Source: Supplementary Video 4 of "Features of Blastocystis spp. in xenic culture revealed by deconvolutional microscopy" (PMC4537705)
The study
The authors film living Blastocystis, a single-celled gut parasite, together with its natural microbial environment. Cultures came from stool of irritable bowel syndrome patients or from healthy pigs and were grown 24-48 h in Jones medium with 10% horse serum. Several forms are recognised (vacuolated, granular, amoebic, cystic), and how they relate is unclear.

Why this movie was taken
It is one of the time-lapse recordings made to watch live organisms, since earlier electron microscopy gave only still images of dead ones. It follows two vacuolated forms, which typically have a thin rim of cytoplasm around a large central vacuole. Culture sediment was mixed with phosphate-buffered saline and sealed under a coverslip at 37 °C. The view is a single greyscale transmitted-light panel with no fluorescent marker visible. The host and subtype for this movie are not stated. The general protocol is one image every 15 min over 24 h; no clock is printed. The scale bar reads 90, unit not printed (probably µm).

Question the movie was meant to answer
Does the appearance of living vacuolated forms change over many hours in xenic culture, and if so how and when?

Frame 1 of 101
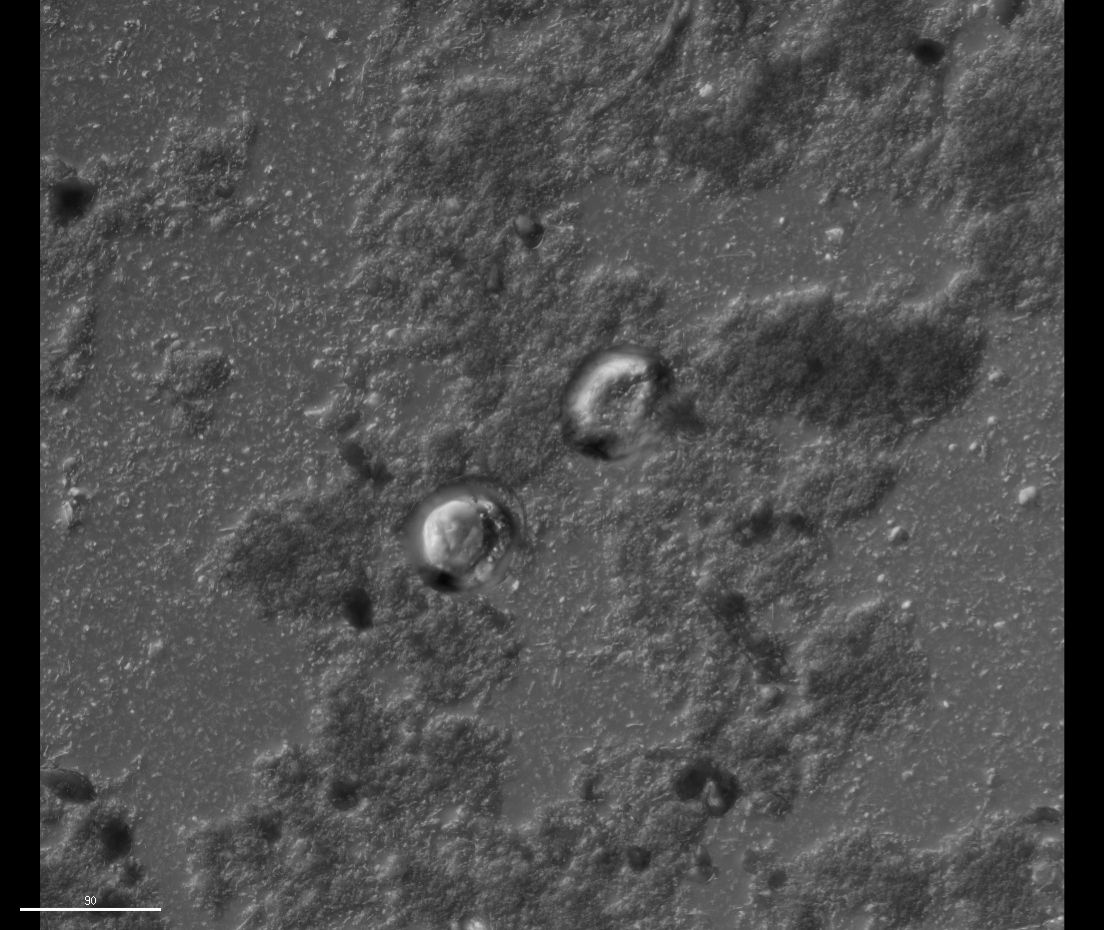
Two Blastocystis cells sit within the bacterial community they were cultured with, and both look intact. Blastocystis is an anaerobic stramenopile. In a typical vacuolated form, a membrane-bound central vacuole, thought to store carbohydrate or lipid, fills most of the cell and presses the nuclei and mitochondrion-related organelles into a thin peripheral cytoplasm. In other work, these cells divide by binary fission, and bacteria often associate with their surface coat.

Here each cell has a smooth, rounded outline, consistent with a plasma membrane that still holds its shape, but their interiors differ. The lower cell contains a large, smooth, refractile body set off-centre, with small granules gathered in the wider rim on one side. The upper cell has a thick, curved refractile band around a rougher, granular middle, so it is not a simple empty-looking vacuole. The contrast reports refractive gradients, so I cannot identify these contents. If the bar is in µm, each cell is roughly 70 µm across, large for the genus.

Bacteria surround them as dense mats and scattered rods. Sealed in diluted medium at 37 °C, the cells probably face dwindling nutrients and accumulating bacterial products; the movie tests whether their form holds or changes over about a day.

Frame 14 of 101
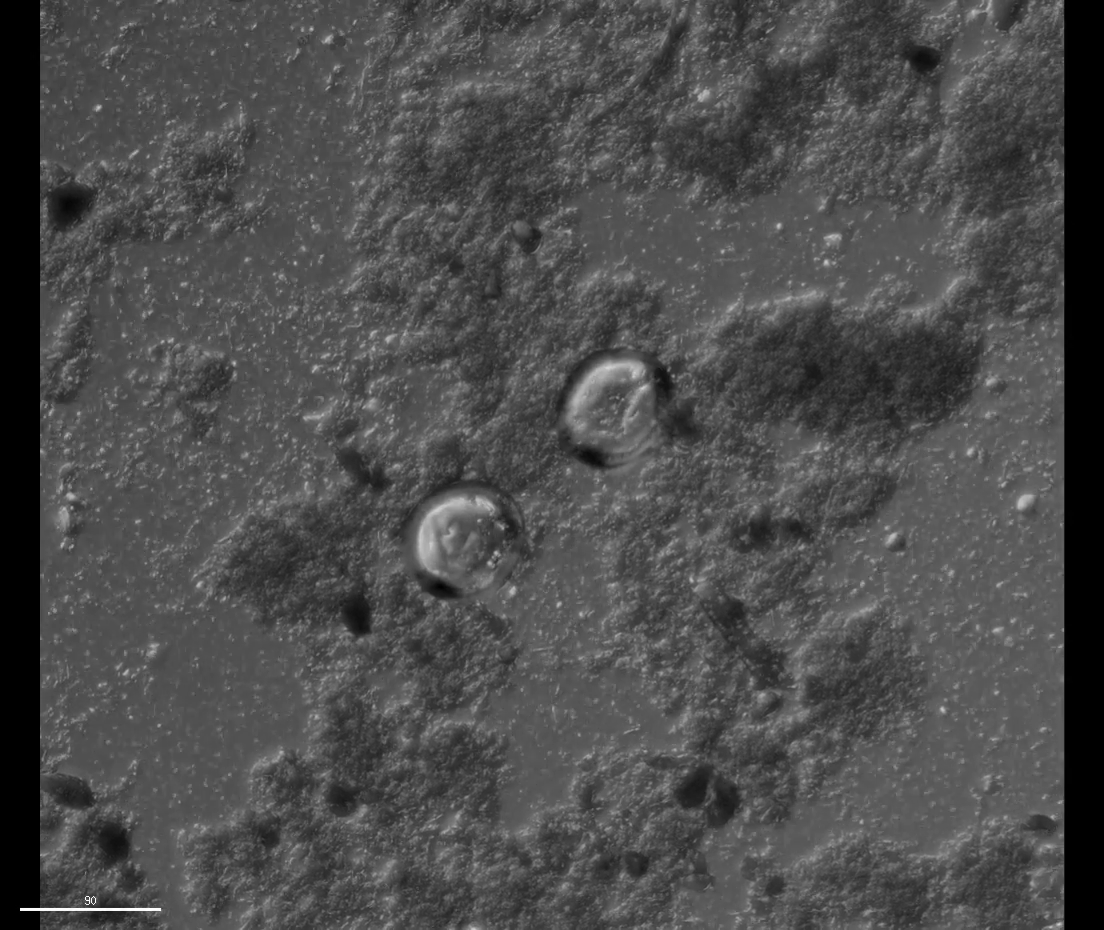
Both cells keep their rounded outlines while their interiors rearrange, over about 3 h if the 15-min interval applies. In the lower cell, the smooth refractile body broadens gradually through the whole interval, its radius growing by about a tenth, until it fills most of the profile and leaves the granules against the rim on one side. That fits a central vacuole swelling and pressing cytoplasm outward, probably through water uptake or a change in its contents. The upper cell also becomes rounder and smoother inside, its rough middle giving way to a broad, clearer area with a fold-like line along one side.

The lower cell's outer outline scarcely widens, so the main change there is internal. Flattening under the coverslip or a focus shift could contribute. Neither cell shows a division furrow or rupture.

Around them, the open fluid holds roughly 10-15% fewer scattered bacteria, with much of the loss in the first hour, while the mats persist. Those bacteria have probably settled, joined mats or moved out of the focal plane; the frames do not show the protists ingesting them.

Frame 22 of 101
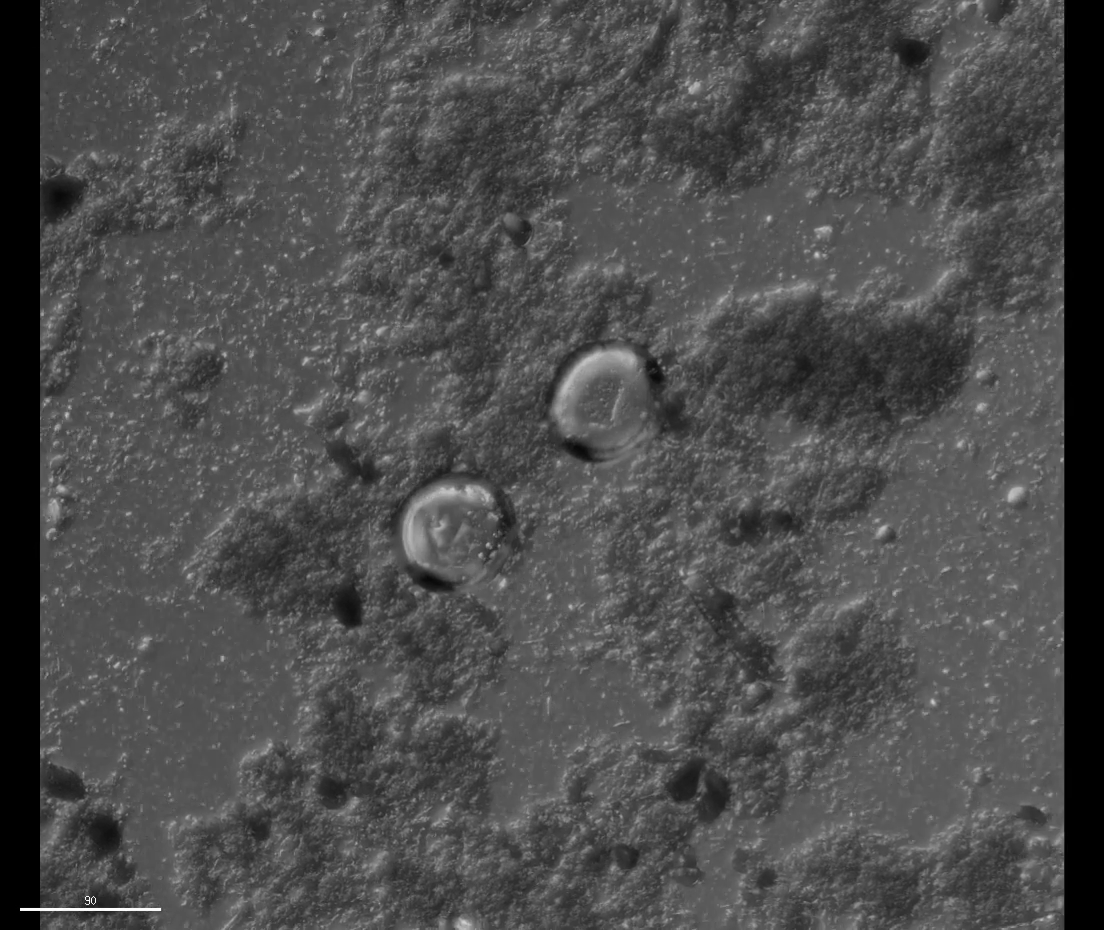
Both cells go on filling out internally, but the upper one smooths while the lower one stays granular. Over roughly 2 h, if the 15-min interval holds, the upper cell's interior gradually becomes more even. Its fold-like line, which had reached toward the rim, shrinks to a short, straighter ridge, and the cell looks slightly rounder. This fits a vacuole filling out and drawing its folded boundary taut, though dissolving or dispersing contents would look similar, and a slow focus change could add to it.

The lower cell's central body keeps expanding, its edge moving out by about another tenth on the side away from the granules and closing on an outer outline that hardly changes. A vacuole growing at the expense of the surrounding rim would look like this. The granules stay in the same part of the rim, so they are not visibly streaming. Irregular refractile patches in its centre and along its upper edge become somewhat more distinct, perhaps cytoplasm or inclusions lying over the vacuole.

Both cells shift together with the surrounding mats, so this is drift rather than motility. Their intact outlines suggest that their membranes still hold, and neither is dividing.

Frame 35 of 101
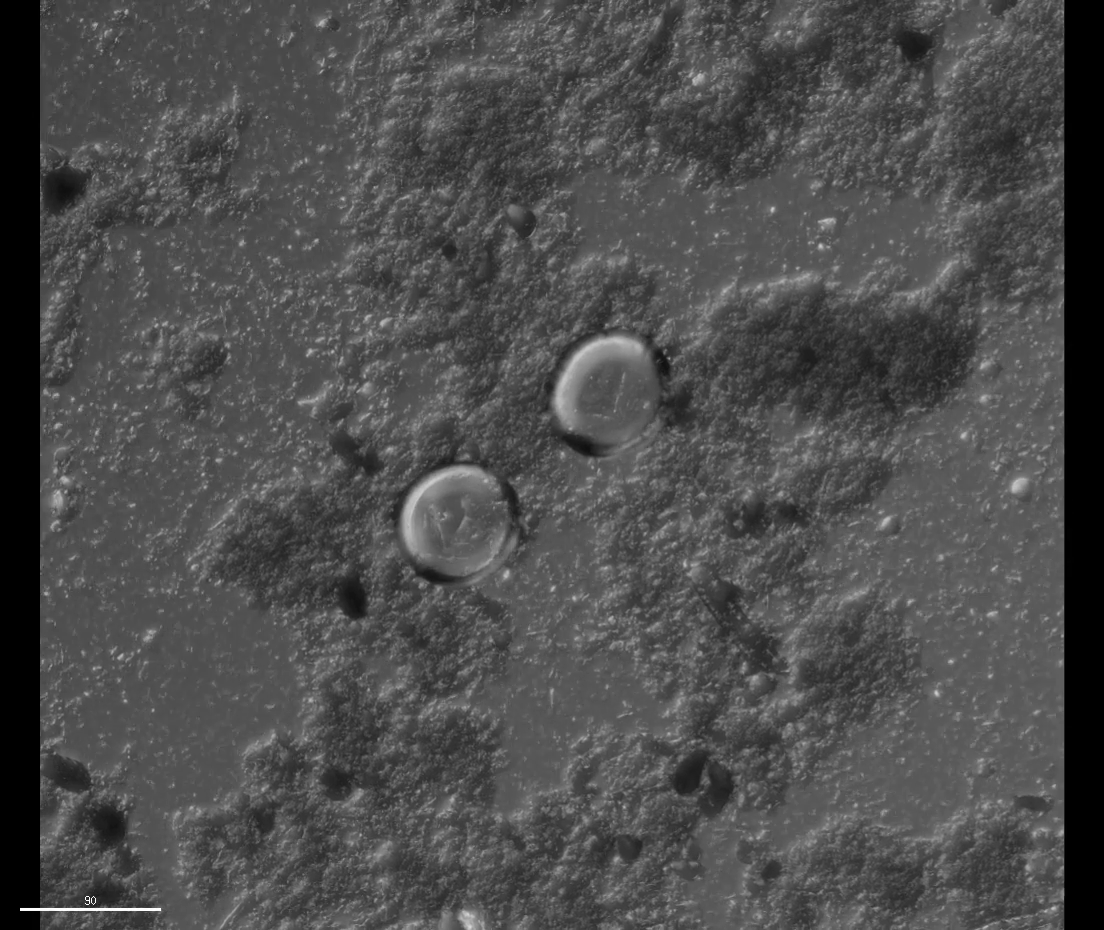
The lower cell now clears internally and comes to resemble the upper one, so the divergence I described was a difference in timing rather than in outcome. Over about 3 h, if the 15-min interval holds, the refractile patches along its upper edge and most of its rim granules fade in the first half; a few granules linger, and the central patches become fainter toward the end. The smooth area then reaches almost to the rim.

The outline hardly widens, so this is internal reorganisation more than whole-cell swelling. The vacuole probably spreads against a thinning cytoplasm while the granules dissolve, merge into it or disperse around the rim; I cannot tell which. Neighbouring bacteria stay comparably sharp, which argues against a large focus shift.

The upper cell is nearly steady, its ridge only thinning. Neither cell divides or ruptures, but smooth, intact outlines do not prove that their metabolism continues.

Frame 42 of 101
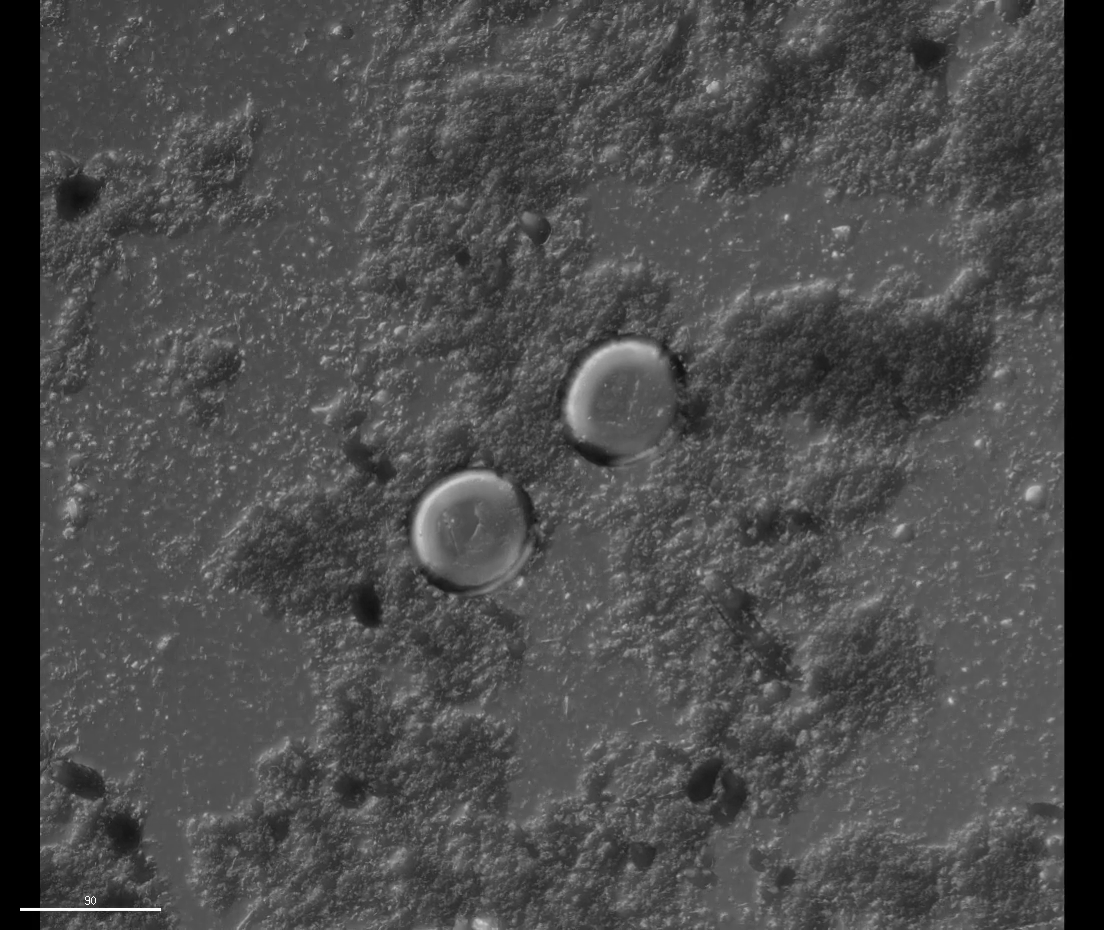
Both cells have settled into the same cleared, smooth-bodied state and change only slowly, over roughly 1¾ h if the 15-min interval holds. In the lower cell, the fine lines and patches over the centre grow fainter but keep their positions relative to one another. The upper cell's thin ridge also fades without moving. Features held in place like this are more likely folds or thin remnants of cytoplasm at the vacuole's surface than particles floating freely inside it, though the contrast cannot prove that.

Both outlines look very slightly wider and the upper one a little rounder, consistent with slow water uptake or gentle flattening under the coverslip. The change is too small to choose between them.

The smooth borders suggest that the outer boundaries still hold, but I see no streaming, division or shape change driven by the cells themselves, so a quiescent cell and one losing metabolic activity would look alike. The bacterial mats also persist, drifting together with both cells.

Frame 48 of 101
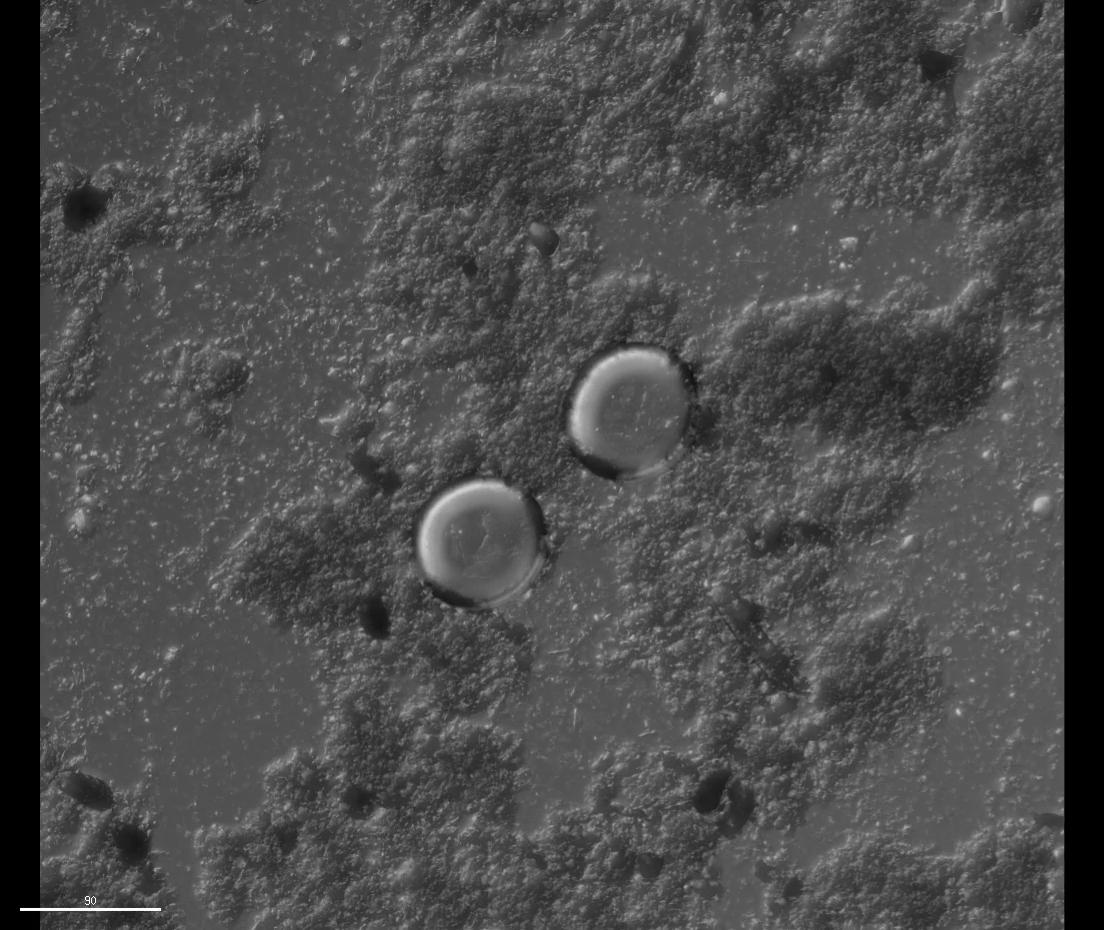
Both cells hold the cleared, smooth-bodied state while their widening begins to speed up, over about 1½ h if the 15-min interval holds. Each outline grows by about 3-5% without an obvious jump, and the rate roughly doubles in the lower cell and rises by about half in the upper one. The fine lines over the lower cell's centre and the upper cell's faint ridge stay in place, which supports my reading of them as surface folds or cytoplasmic remnants.

Water entry, perhaps favoured by dilution in saline or by weakening ion control, would stretch a cell in this way and could accelerate as that control fails, but passive flattening under the coverslip would widen it too. Outlines alone cannot separate the two. Neither cell leaks, buds or divides.

The bacteria offer little contrast: the clear single rods in the open area beside the lower cell keep both position and orientation from frame to frame, as the mats do. They are probably stuck to the glass rather than swimming, so only the two cells are visibly changing here.

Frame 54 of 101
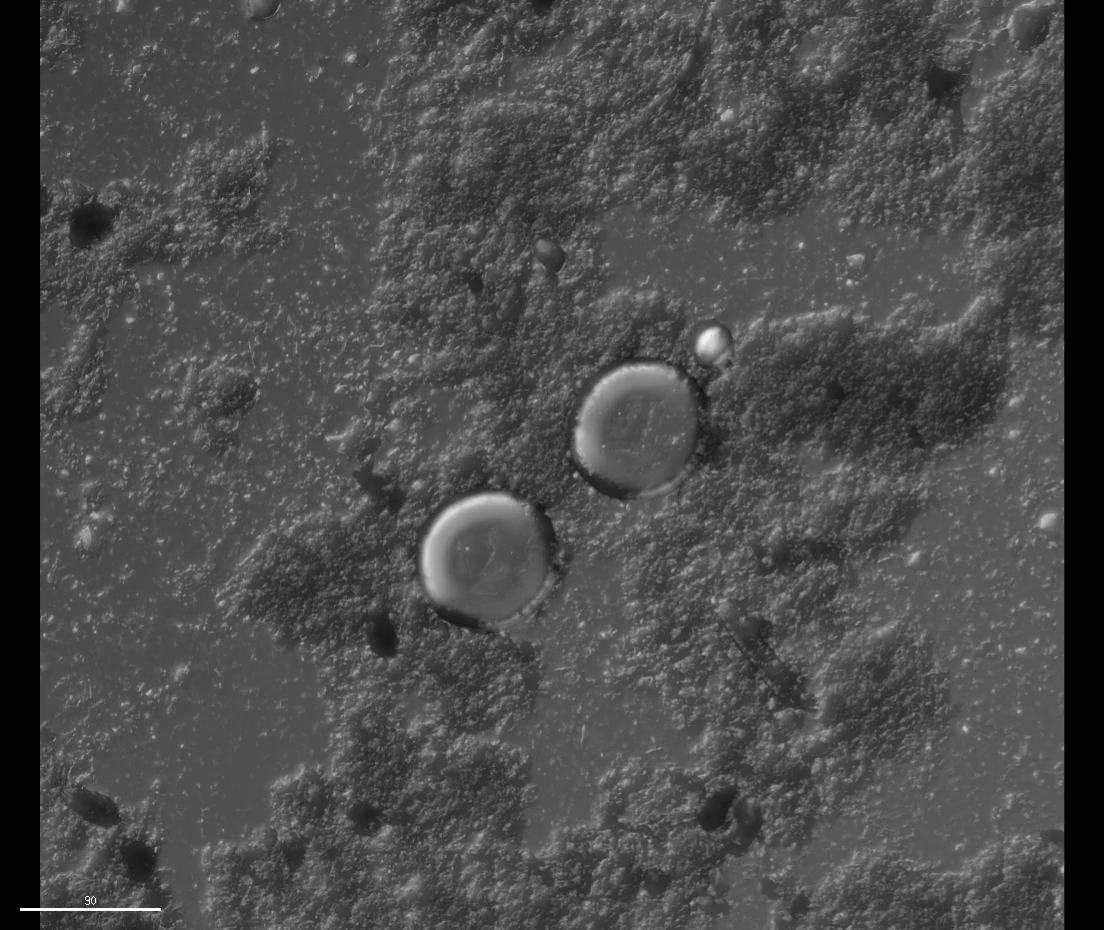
Both Blastocystis widen faster than before, then the upper one nearly stops just as a third rounded body appears beside it. Each cell's radius grows by about 5-6% over the interval. For most of it, only bacterial mat lies at the site where the body will form. A small, strongly refractile body then becomes visible just off the upper cell's rim, at the edge of the mat, and is clearly larger one frame later, about 15 min if the interval holds. By then it is roughly a quarter to a third of the cell's width, with a smaller lobe on one side.

Its timing points to the upper cell as the source. That cell's widening drops to about a third of its rate and its edge relief falls by roughly 12%, while the lower cell goes on widening at full speed, so a change shared by the whole slide does not explain it. Release of contents under pressure would do this, if an outlet opened out of sight. A gas bubble from bacterial fermentation or a small cell arriving from outside the focal plane is still possible, because I see no neck, and the upper cell's outline stays smooth without shrinking, so I would not call it budding or division.

Inside both cells, the faint lines keep their positions, so their cleared state is unchanged.

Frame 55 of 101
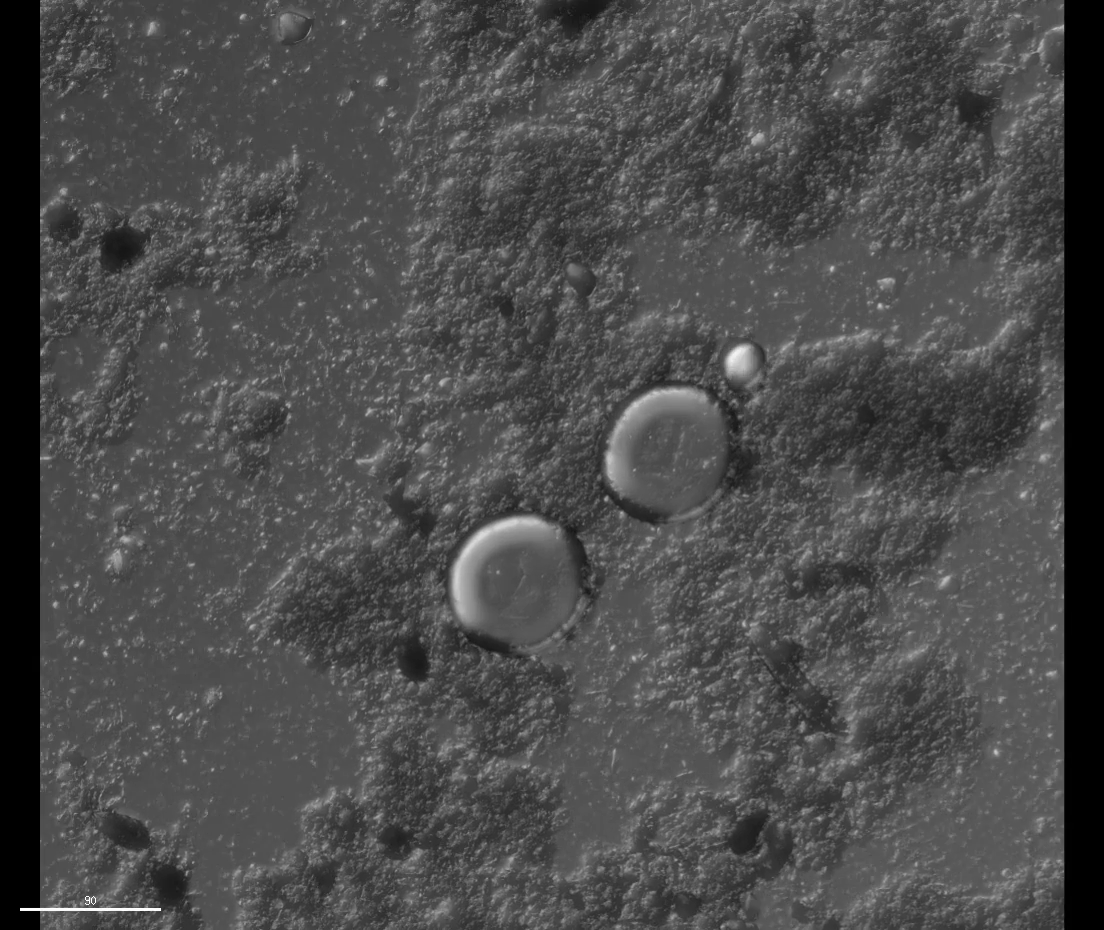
The small body beside the upper cell is still enlarging, but more slowly than when it appeared, while both Blastocystis stay in their cleared state. Over one frame, about 15 min if the interval holds, it grows by perhaps a tenth and becomes more evenly rounded, and its side lobe is less distinct, as if being absorbed or covered. It keeps its place against the upper cell and the mat edge even as the whole field shifts together, so it is probably lodged there rather than swimming past.

Rounding while growing fits a surface-tension-bounded droplet or gas bubble, or a swelling vesicle; a cell taking up water remains possible. No connecting neck is visible, but the upper cell hardly widens while the lower one still gains about 1-2% in the same step, which again suits contents leaving the upper cell. A single step is too short to prove it.

In both cells the faint internal lines and specks hold their positions and the outlines stay smooth, so neither shows damage that would mark an outlet.

